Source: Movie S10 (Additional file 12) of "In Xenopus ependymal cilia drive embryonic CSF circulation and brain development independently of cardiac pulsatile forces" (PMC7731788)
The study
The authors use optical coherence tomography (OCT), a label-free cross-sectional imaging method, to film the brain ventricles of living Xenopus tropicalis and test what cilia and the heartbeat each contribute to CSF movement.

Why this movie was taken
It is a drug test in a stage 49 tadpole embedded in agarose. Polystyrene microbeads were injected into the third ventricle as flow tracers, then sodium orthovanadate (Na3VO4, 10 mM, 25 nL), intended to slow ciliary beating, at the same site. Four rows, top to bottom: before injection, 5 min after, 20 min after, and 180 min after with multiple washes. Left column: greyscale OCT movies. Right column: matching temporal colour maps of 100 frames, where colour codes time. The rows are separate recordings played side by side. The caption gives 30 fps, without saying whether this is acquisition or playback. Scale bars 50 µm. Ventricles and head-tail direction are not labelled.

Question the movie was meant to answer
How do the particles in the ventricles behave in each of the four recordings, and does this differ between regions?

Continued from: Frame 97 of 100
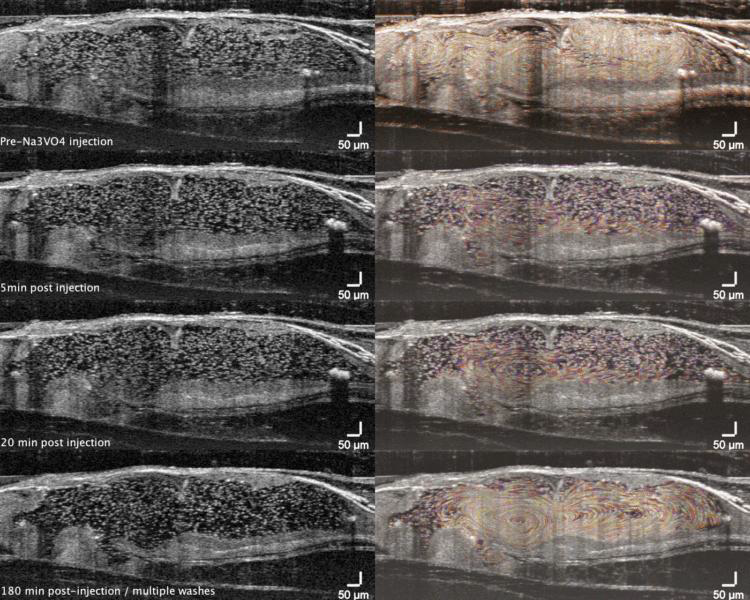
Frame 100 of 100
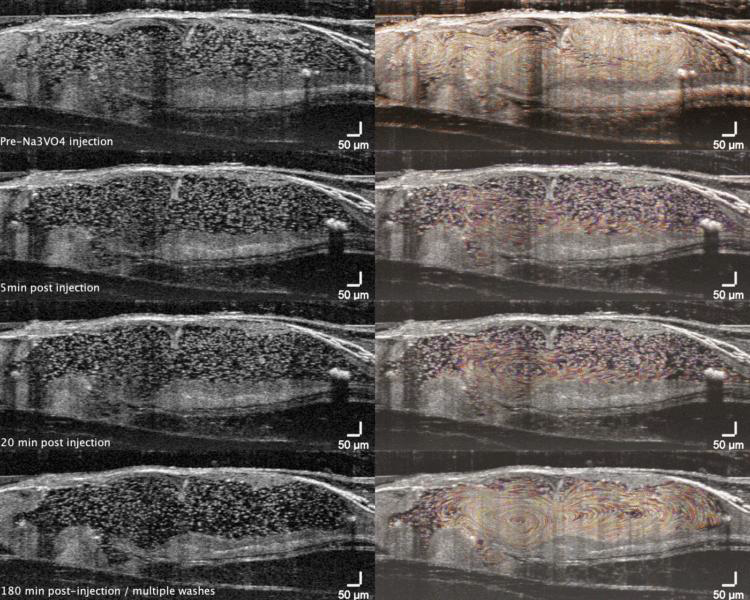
At 5 min, CSF in the middle of the fourth ventricle is nearly stagnant. A small ring-like arrangement of beads there stays recognisable and almost in place over these four frames, as expected if little flow shears neighbouring beads apart. The middle of the same chamber also keeps its bead pattern at 20 and 180 min, where it lies near the slow centre of the circulation, so over about 0.1 s the ring separates these recordings only from the fast pre-drug flow, in which the pattern is largely reshuffled. The slow floor stream at 5 min still moves beads past it.

The roof, fold and floor hold still, and no recording gains or loses flow. The movie ends without a regular wall pulse. Whatever the heart contributes, it does not maintain the fast whorls when vanadate is acting, which fits cilia as the main steady drive. Beat frequency was not measured, so whether recovering cilia beat faster or simply more of them beat remains open.

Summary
In this tadpole brain, motile cilia on the ventricle lining probably circulate the CSF. Their dynein motors use ATP, and vanadate blocks that step. Each recording samples one steady flow state for 100 frames, about 3.3 s if 30 fps is the acquisition rate, so the changes appear between recordings. Before the drug, CSF runs caudally along the midbrain and fourth-ventricle floors at about 100 to 160 µm/s and returns rostrally under the roof, while the third ventricle holds a whorl of opposite sense. At 5 min the same midbrain and fourth-ventricle circuits run at roughly a tenth of that speed, and the third ventricle is almost still. At 20 min little has changed. By 180 min, after washing, the midbrain floor regains just over half its speed and the fourth-ventricle floor about a third, but the third ventricle hardly recovers. Tissue movements are brief: jolts at 5 min (mainly frame 28) and a slow shift of the whole head before the drug (frames 57-90). The pattern fits a reversible, uneven loss of ciliary drive, but the cilia are not resolved.

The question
Mostly answered. Beads circulate fast before vanadate, slow to about a tenth at 5 min, stay slow at 20 min and recover in part by 180 min, always in the same direction in the midbrain and fourth ventricles. The looser loops in the 5 min map exaggerate its difference from 20 min, probably because the jolts blur them. Regions differ: the third ventricle, where the drug was injected, slows most and recovers least; the midbrain recovers best. Speeds assume 30 fps acquisition, the slice probably shifted between some recordings, and no vehicle-injected control appears. The chambers are unlabelled here but are named in the study's Movie S5, which shows the same pre-drug recording.

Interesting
1. The third ventricle nearly stops at 5 min and is still nearly still at 180 min, when strong whorls have returned elsewhere. The difference is clear, the cause uncertain: a higher dose at the injection site, local injury, or cilia slower to recover. Injecting vanadate into the fourth ventricle instead, with vehicle controls and direct imaging of cilia, would separate these.

2. Slowed CSF keeps its direction, and at 180 min the whorls on either side of the roof fold turn in the same sense. I am confident of both. Floor cilia pushing caudally along the whole length would explain them; I am only moderately sure that the fold splits the circulation. Removing the fold, or releasing dye on one side, would test exchange.

3. Before the drug, the rostral stream under the midbrain roof speeds up and slows about 1.5 to 1.7 times per second, without reversing. It is probably a heartbeat ripple on a cilia-driven flow; confidence is moderate, since no heart trace was recorded. In the study's Movie S8 circulation persists after cardiac ablation, so the heart is not the main drive. Simultaneous heart imaging, then stopping the heart, would test whether the ripple goes.

